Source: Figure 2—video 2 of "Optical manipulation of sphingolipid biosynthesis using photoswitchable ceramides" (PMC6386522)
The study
The authors made ceramide lipids carrying an azobenzene group, which changes between a straight (trans) and a bent (cis) shape under different colours of light, and tested how they behave in artificial membranes and as substrates for sphingolipid-making enzymes.

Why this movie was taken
It is part of the test of caCer-4, which has the azobenzene in its sphingoid base, in a model membrane. There are no cells: it is a supported lipid bilayer on mica, made of DOPC, cholesterol, sphingomyelin and caCer-4 (10:6.7:5:5), a type of mixture that can hold liquid-ordered and liquid-disordered phases. Single panel, high-speed atomic force microscopy at room temperature. Colours show the error signal (scale -60 to 120 mV), not fluorescence and not calibrated height. A pink circle marks switching to cis (UV-A, 365 nm); a blue circle marks switching back to trans (470 nm; the caption prints 'trans-ACe-1', probably a slip for caCer-4). About 1.5 s per frame; printed clock 00:00 to 03:32, apparently min:s. Scale bar 500 nm.

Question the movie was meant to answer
Does switching the shape of caCer-4 with light change the lipid domains in the bilayer, and if so how, where and how quickly?

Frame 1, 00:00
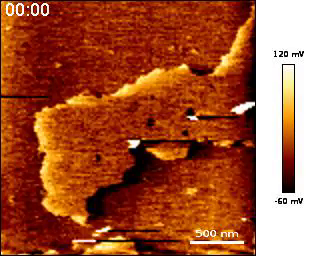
The lipids of this supported bilayer appear to have sorted into two coexisting phases, a large patch about 2 µm across and the membrane around it. In mixtures like this, sphingomyelin and cholesterol pack into a thicker liquid-ordered (Lo) phase, while unsaturated, kinked DOPC fills a thinner, more fluid liquid-disordered (Ld) phase. The height mismatch exposes hydrocarbon chains at the boundary, and the resulting line tension favours short, smooth borders.

The error signal marks steps rather than height: the patch has a bright rim on its left and upper sides and a dark rim on the opposite lower side, as expected of a raised plateau, so it is probably Lo. Its interior and surroundings look alike because both are flat. Small pits within it are probably Ld inclusions, and its irregular outline suggests that it has not relaxed to a rounded shape, perhaps because mica slows the lipids. The streaks trailing bright spots are the tip losing contact behind tall material.

No illumination mark is present, so this is the baseline, with caCer-4 presumably mostly trans. Straight trans-caCer-4 should pack well among ordered chains. The experiment asks whether bending it to cis with UV-A loosens that packing, shifting lipid between phases and moving the boundary, and whether 470 nm light reverses this.

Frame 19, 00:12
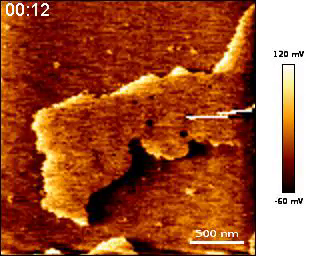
Without any light mark, the domain is slowly tidying its own border, as line tension would predict: lipids exchange and flow along the Lo/Ld boundary, removing short, sharply curved stretches of it. The lower edge, jagged at the start, is now a smoother concave curve, and the notch in the upper edge has become shallower. One small pit in the left part of the patch was lost within the first few seconds and stayed absent, probably because a tiny Ld inclusion is costly and its lipids disperse or join the larger phase. Two other pits, roughly 60 nm across, persist. The pit beside the tall, streaking material is no longer distinguishable, but the tip disturbance there makes its closure uncertain.

The overall outline barely moved, so this is local relaxation, probably slowed by the mica and perhaps assisted by the scanning tip. It sets the dark baseline: any response to UV-A must be faster or larger than this smoothing.

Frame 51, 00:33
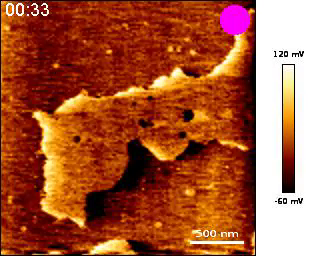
The Lo domain now appears to be partly fluidising: Ld regions open inside it and cut into its border, within about five seconds in which UV-A came on. In the dark until 00:28 the border only wavered slightly. By 00:33, with the UV-A mark showing, one pit has widened from roughly 60 to 100 nm, another has elongated, a new one has opened in the left part of the patch, and the upper-left border is notched and pulled back. Fixed specks hold their positions, so this is not drift.

Probably, bent cis-caCer-4 no longer fits among ordered sphingomyelin chains, so Lo lipid mixes into Ld, both at edges and at interior defects. The loss is uneven, and most of the domain remains. Tip or heating effects are not excluded, so reversal under 470 nm will be the test.

The pit by the streak was merely hidden earlier: it was visible again by 00:15, and it is the one that has now widened.

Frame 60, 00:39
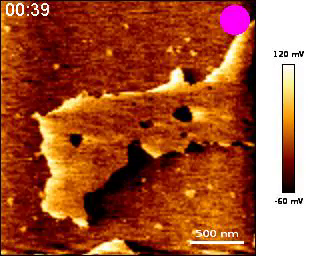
The Lo domain keeps losing lipid to the Ld phase while UV-A stays on, now from every exposed side. The pit ahead of the streak widens steadily from about 100 to 180 nm across and becomes angular, and the left pit nearly doubles. The bulging edge of the lower arm is cut back by about 100 nm into a straight diagonal, the upper notch deepens and the left border becomes indented.

Growth is selective: the middle pit barely changes, while the small one below the largest seems to shrink. Probably line tension still closes tiny Ld inclusions, whereas larger ones expand because the Lo phase is no longer favoured at its former area.

Single azobenzenes switch in picoseconds, so this seconds-long erosion probably reflects gradual build-up of cis-caCer-4, slow lipid mixing, or both. Loss on all sides makes directional tip scraping less likely, but heating remains possible.

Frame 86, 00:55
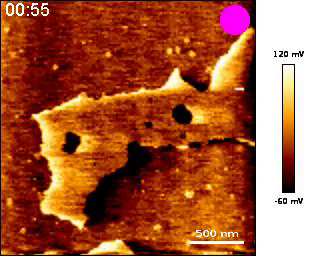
The Lo domain is still losing area under UV-A, but most of the border retreat is over by about 00:46, after which the membrane mainly rounds off and coarsens. The blunt projection on the lower edge, about 90 nm deep, disappears mostly between 00:43 and 00:46. Over the same seconds the upper notch extends until it reaches the position of a tiny Ld pit, which probably merged with it.

The largest pit then stalls near 180-190 nm and becomes rounder, while the left pit keeps growing, from about 115 to 155 nm wide and 200 nm long. The middle pit shrinks from about 120 to 65 nm across.

Slowing with the light still on suggests that cis-caCer-4 is nearing its photostationary level and the phases a new balance, with less Lo. The rounding pits and lost projections indicate that line tension persists, so the phases remain distinct. Growth of large pits while a smaller one shrinks resembles Ostwald ripening, although local pinning by mica could also explain the unevenness.

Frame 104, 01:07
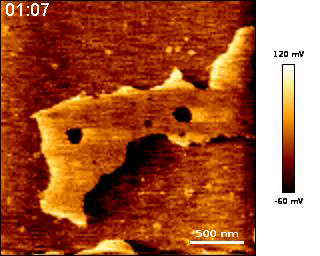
The Lo domain stops its overall loss and begins to recover in places once UV-A goes off, between 00:57 and 00:58, although 470 nm light has not been given. From about 01:01 the left pit contracts from roughly 200 to 145 nm in length. The largest pit shortens less, and Lo lipid advances by some tens of nanometres along the upper border and the separate Lo lobe beside it.

Recovery is not uniform: the inner corner of the lower border retreats by about 100 nm, mostly by 01:03, becoming a rounded bay. The scan was disturbed nearby as the light went off, so the tip may have contributed.

Azobenzenes usually revert slowly in the dark, so much cis-caCer-4 probably remains. Once photoswitching stops, line tension may close pits while trans-caCer-4 and other lipids mix in from unlit membrane. Cooling after illumination would also favour Lo, so heating is still not excluded.

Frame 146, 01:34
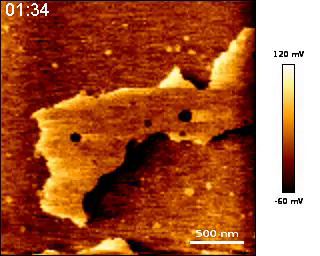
The Lo domain keeps slowly recovering its own interior without a visible light mark. The left Ld pit slips only from about 145 to 130 nm until 01:25, then contracts to roughly 90 nm by 01:34, while the largest shrinks more steadily, from about 160 to 125 nm across, and rounds. Lo lipid also fills indentations of the left border, advancing by up to about 65 nm, and the upper border straightens.

The two small pits barely change, although line tension alone should close them first. The growing Lo phase probably fills pits that UV-A enlarged, while small pits are pinned, perhaps by mica defects. Gradual loss of local cis-caCer-4, by dark reversion or exchange with unlit membrane, could drive this; exchange is the likelier of the two, since other cis photolipids stay fairly stable in dark bilayers [PMC9221121]. Cooling should finish sooner, so it explains this late recovery poorly.

Not all edges gain: the right part of the lower border retreats about 100 nm beside a lip that extends, so lipid redistribution or tip effects still contribute. This dark recovery must be subtracted from any later 470 nm response.

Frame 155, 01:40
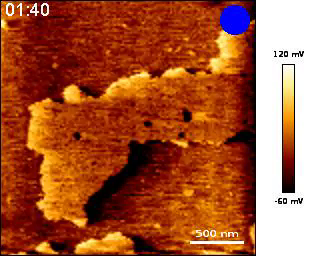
The Lo domain now regrows: 470 nm light should return bent cis-caCer-4 to straight trans, which packs with sphingomyelin and cholesterol, so lipid leaves Ld for Lo. The border and pits barely change until 01:37. By 01:39, with the 470 nm mark on, the upper border is sprouting lobes, and by 01:40 Lo has advanced up to about 140 nm there, filling the gap to its upper-right lobe. The upper part of the left border gains about 100 nm, the lower bay about 80 nm, and the Lo patch below expands too.

Along its upper and left sides Lo now covers about 0.08 µm² more than before UV-A, so it overshoots rather than just recovers. Perhaps the membrane was not fully trans or not at equilibrium at the start.

The left Ld pit shrinks from about 90 to 70 nm and the largest from about 125 to 100 nm, while the two small pits hardly change, consistent with pinning.

Growth within about 3 s far outpaces the dark recovery. The lobes suggest that lipid joins faster than line tension can smooth the border. Heating alone should melt Lo under either light, so this reversal favours photoswitching, although the scan was briefly disturbed at light onset.

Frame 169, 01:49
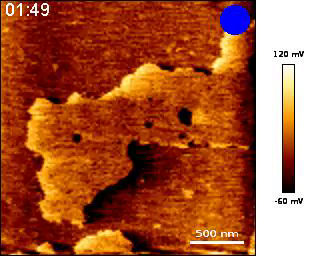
The Lo domain's rapid regrowth slows after about 01:43 under continued 470 nm light, and the membrane then mostly redistributes lipid. Until then, Lo fills the gaps between the new upper lobes, merging them into one front, and closes most of the Ld wedge at the far end of the lower border. A convex bulge also pushes up to about 100 nm into the bay. The early slowing suggests that most accessible cis-caCer-4 has reverted and the phases are near a new balance.

Afterwards the isolated upper lobe loses about 80 nm, the left flank of the merged front is cut back into a slope, and the lower Lo patch rounds, as line tension would favour.

The two larger Ld pits run the other way: after 01:42 the largest reopens from about 100 to 130 nm across and the left one from about 65 to 90 nm. Their narrowing at 01:40 was therefore not a lasting light response. Because both reopen together, a tip accident at one spot is an unlikely cause. Lipid drawn from pit rims toward the advancing outer edges might explain it; renewed cis formation is unlikely.

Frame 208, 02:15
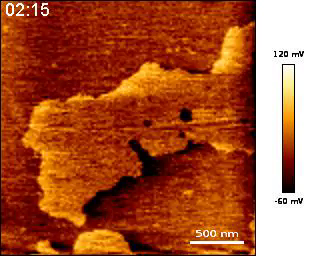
The Lo domain now mainly moves lipid along its outline, with a net gain only at the bay, and this outlasts the 470 nm light, which goes off between 01:58 and 02:00. Its upper and left borders, taken together, hold the area they gained. By 02:01 the shelf along the upper side of the bay bulges into Ld. By 02:10 it has advanced about 90 nm, reducing the bay's inner end to a channel roughly 100 nm wide, although a notch at a former border pit lags behind, perhaps pinned. The upper-left indentation has filled, and the lower Lo patch is now a smoother dome.

The left Ld pit widens from about 90 to 115 nm while the light is on, holds until 02:06, then shrinks and is gone by 02:15. The largest pit likewise swells from about 130 to 155 nm and then narrows to about 120 nm.

Trans is the stable form, so no reversal is expected in the dark. Probably lipids are still redistributing toward the new balance while line tension closes the left pit. Because pits also shrank after UV-A ended, a minor heating effect of illumination remains possible.

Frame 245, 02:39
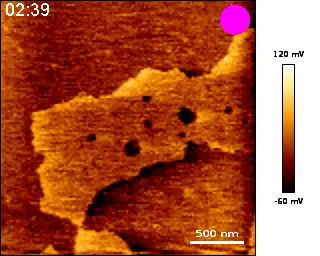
The Lo domain first sheds its costliest edges in the dark, then begins to fluidise again under a second UV-A pulse. Between 02:18 and 02:19, within a single scan, the two sides of the bay's narrow channel fuse. This traps Ld lipid at its inner end as an isolated pit, supporting pinning there, and the ragged lower border becomes a nearly straight diagonal. Joining the two edges removes much high-tension boundary, probably explaining why the final closure is so fast. The bulge on the upper part of the left border also draws back by about 50 nm. The lower arm and lower Lo patch meet through a thin neck by about 02:31, still in the dark.

UV-A comes on between 02:36 and 02:37. By 02:39 the largest pit has widened from about 115 to 155 nm and the trapped one from about 110 to 150 nm. Three pits of 65-80 nm become distinct: one where only a faint dimple existed, and another in the left part of the patch, about 150 nm from the pit that closed by 02:15. A step is also cut into the lower border. The two small pits barely change. A repeated response within seconds strengthens the case for cis-caCer-4 destabilising Lo, with weak spots opening first, though UV heating remains possible.

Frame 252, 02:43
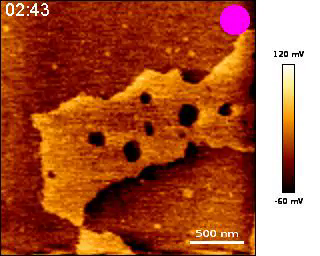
The Lo domain keeps fluidising under the second UV-A pulse, losing lipid about equally at its outer border and at its internal Ld pits. The newly opened left pit widens from about 70 to 150 nm in roughly four seconds and the one on the right from about 65 to 120 nm, whereas the pit trapped from the bay lengthens to about 195 nm by 02:40 and then nearly stalls. The largest reaches about 200 nm. A shallow 60 nm pit opens near the left border by 02:40 but does not grow, so more breaches can form while cis-caCer-4 presumably accumulates.

Of the two supposedly pinned pits, one lengthens to about 130 nm, while the one below the largest fades, as in the first pulse; pinning is therefore weaker than I suggested. Mostly after 02:40, the left border retreats by 60-90 nm and straightens, so line tension still shapes the edge. The upper border also falls back by tens of nanometres, and the notch beside the upper-right lobe reopens. Much of the lower border barely moves, which argues against uniform erosion; local composition, mica contact or tip effects could explain the difference.

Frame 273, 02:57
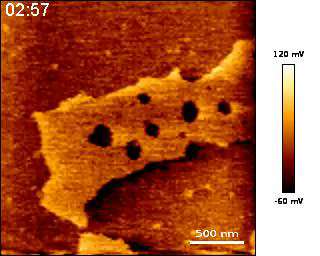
The Lo domain keeps losing lipid to Ld until UV-A goes off between 02:51 and 02:52, then begins a partial recovery, as after the first pulse. Under light, the left pit widens from about 150 to 205 nm and the bulge on the upper border is cut back by about 80 nm into a straight slope, mostly by 02:48. The shallow pit near the left border disappears by 02:48 and the border then retreats to its position, so it probably opened outward along weakened Lo. The trapped pit shortens even with UV-A on, so pits still exchange lipid.

After light-off, the largest pit narrows from about 200 to 175 nm by 02:57 and the upper and right pits shrink, but the left pit stays large. The neck to the lower Lo patch gives way by 02:54, leaving a gap of about 50 nm by 02:57. Line tension alone does not pinch a flat strip, so residual Lo loss or tip disturbance, visible there at 02:52, probably contributed. Dark shrinkage this prompt again leaves room for slight heating.

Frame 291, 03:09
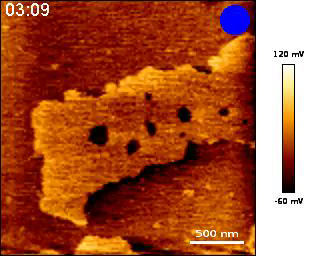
The Lo domain regrows within about three seconds of the second 470 nm pulse, repeating the first reversal. In the dark until 03:06 it recovers only a little: Lo creeps outward by up to about 50 nm along parts of the upper border, and most pits shrink slightly, though the left one does not and the lower Lo patch still draws back. The 470 nm mark is on at 03:07, and by 03:09 Lo advances about 65-80 nm along the left and upper-left borders. It also fills most of the roughly 100 nm notch beside the upper-right lobe. The fresh upper front is again lobed, as if lipid joins faster than line tension can smooth it.

The internal Ld pits contract too: the upper one from about 90 to 60-75 nm across, the left one from about 210 to 185 nm and the largest from about 165 to 145 nm. The lower border hardly moves and the gap to the lower patch stays open, so Lo recruitment is uneven, perhaps through local pinning or lipid supply.

In the dark the largest pit changed shape, but its area kept falling slowly, so the shrinkage after UV-A was genuine; lipid exchange or slight cooling could explain it. Repeated regrowth under 470 nm supports return of cis-caCer-4 to trans.

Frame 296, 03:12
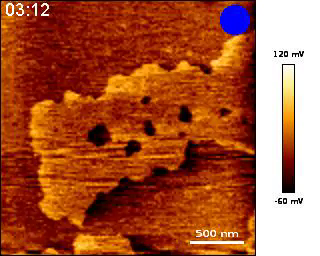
The Lo domain keeps growing under the second 470 nm light, and now its lower border joins in. That border was nearly straight at 03:09, but it becomes slightly uneven by 03:10 and scalloped by 03:12, where Lo bulges up to about 65-80 nm into Ld. At its far end an Lo lip also extends outward. The lobed growth seen earlier on the upper front thus appears here too, probably because ordered lipid joins faster than line tension can smooth the edge. Scan streaks cross this region, so fine detail there is uncertain.

The new upper lobes merge into a broader front, and the notch to their left partly fills, while the left border gains only about 35 nm in places. The lower border was therefore delayed by seconds rather than pinned, as I suggested at 03:09.

The internal Ld pits do not close further, and the left one may widen slightly. Trans-caCer-4 recruitment thus favours the outer border, perhaps because surrounding Ld supplies more lipid than enclosed pits can.

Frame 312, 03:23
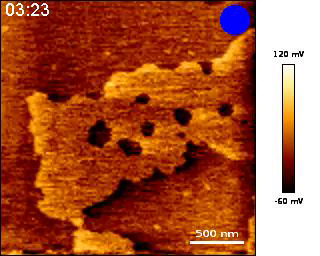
The Lo domain has finished its fast outward growth and now redistributes lipid under continued 470 nm light, as after the first pulse. Between 03:12 and about 03:17 Lo reconnects with the lower patch through a thin neck, and the lip beyond the bay advances by some tens of nanometres. The upper lobes merge further, nearly isolating a small Ld notch beside the upper-right lobe, while a small lobe on the upper-left border is cut back.

Meanwhile most internal Ld pits reopen. The pit formerly called the largest widens from about 135 to 165 nm by 03:20 and then stalls; the upper and right pits grow from about 75 to 115-125 nm, and the left one from about 205 to 225 nm. The pit nearest the lower border lengthens from about 150 to 210 nm, mostly after 03:17. The smallest barely changes.

Such reopening under both 470 nm pulses, in many pits at once, points to a property of the membrane rather than the tip. Perhaps Lo, tightening around trans-caCer-4, condenses or expels dissolved DOPC into nearby pits, or pit rims supply lipid to advancing edges; renewed cis formation remains unlikely.

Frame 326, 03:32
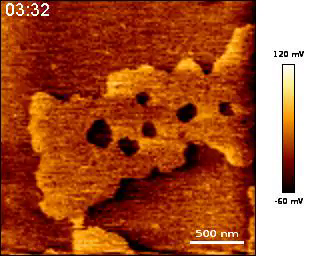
The Lo domain holds its regrown outline and mainly rounds its edges, both under 470 nm light and after it goes off between 03:27 and 03:29. The pit nearest the lower border has drawn up from an elongated 210 nm shape to a compact one by 03:27 without losing area, and the scallops along that border become shallower. The lip beyond the bay extends by about 65 nm, and the neck to the lower patch persists.

The nearly enclosed notch beside the upper-right lobe opens into a V instead of closing, as the lobe's shoulder retreats into a straighter flank. The left pit still widens slightly, to about 230 nm, and the right-hand large pit stays open, while the smallest fades, as line tension would favour. Together the pits now cover about as much area as at the end of the second UV-A pulse, so only the outer border has been reversed.

Without light, the Lo phase does not fall back, consistent with stable trans-caCer-4, but only about four seconds are recorded. Overall, two UV-A losses and two 470 nm regrowths, each within seconds, support reversible photoswitching of Lo/Ld partitioning; the pits' uneven behaviour and any slight heating remain unresolved.

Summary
The bilayer's lipids sort into a thicker, probably liquid-ordered (Lo) domain rich in sphingomyelin and cholesterol, surrounded by fluid, DOPC-rich Ld membrane. Line tension smooths their boundary, while caCer-4 probably alters the balance between the phases as it changes shape.

In the dark until 00:28, the domain only tidies its border. Under UV-A (from 00:30), Ld pits open and widen inside it and its edges retreat, mostly by 00:46. After light-off (00:57-00:58), pits partly close and the upper and left borders slowly regain about half of their loss. The first 470 nm pulse (01:39 to 01:58) makes Lo advance by up to about 140 nm by 01:40, past its starting outline on those sides. Growth slows after 01:43, and smoothing outlasts the light, with the bay's channel fusing by 02:19.

A second UV-A pulse (on by 02:37, off by 02:52) opens more pits and cuts back the upper and left borders. The second 470 nm pulse (on by 03:07) regrows the outer border within seconds, while several pits briefly contract and then reopen. Lo holds its regrown outline to 03:32.

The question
Yes: switching changes the domains, and repeatedly. UV-A shrinks Lo from its borders and from internal pits, visibly within about 3 s and mostly over 10-15 s (00:30-00:46, 02:37-02:49). Light at 470 nm regrows Lo faster, within about 3 s, mainly at the outer border (01:39-01:43, 03:07-03:12). Opposite responses to two wavelengths, each repeated, argue against drift, tip scraping or simple heating. Elsewhere, another azobenzene lipid also dissolved and reformed ordered domains [PMC7115998].

The movie answers clearly that light remodels the domains reversibly, but only partly how. Packing loss by cis-caCer-4 is inferred, since neither isomers nor composition are measured, and there is no caCer-4-free control. Pits do not fully reverse, and some recovery begins in the dark.

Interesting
1. Border and interior part ways under 470 nm light: Lo ends beyond its starting outline, yet by 03:27 the pits again cover about 0.12 µm², as much as under the second UV-A pulse. A companion caCer-3 movie also shows an outline that grows past its start while pits remain. The divergence is certain, its cause is not: pit rims may feed the advancing edge, or enclosed Ld may exchange too little lipid. Longer imaging, and repeated pulses on pit-free domains, would test it.

2. Lo grows and shrinks with different edge shapes: lobed under 470 nm (01:40, 03:12), about twice as rough as under UV-A, where edges are straight or concave with sharp corners (00:55, 02:51). Growth may outrun smoothing by line tension. The pattern is fairly sure, the explanation tentative. Lower light doses should give smoother fronts if it is right.

3. Some of the border returns to the same place in both UV-A pulses: the upper-left corner and the upper-border spike recur within about 20 nm, and much of the left border lies close by (00:55, 02:49). The middle of the upper border stops about 50 nm further out, and the lower border further still. Fixed contacts with mica may pin Lo at the recurring points. I am confident in the recurrence, less so in pinning. Many cycles on mica and on a cushioned support, with varied scan direction, would separate pinning from tip effects.

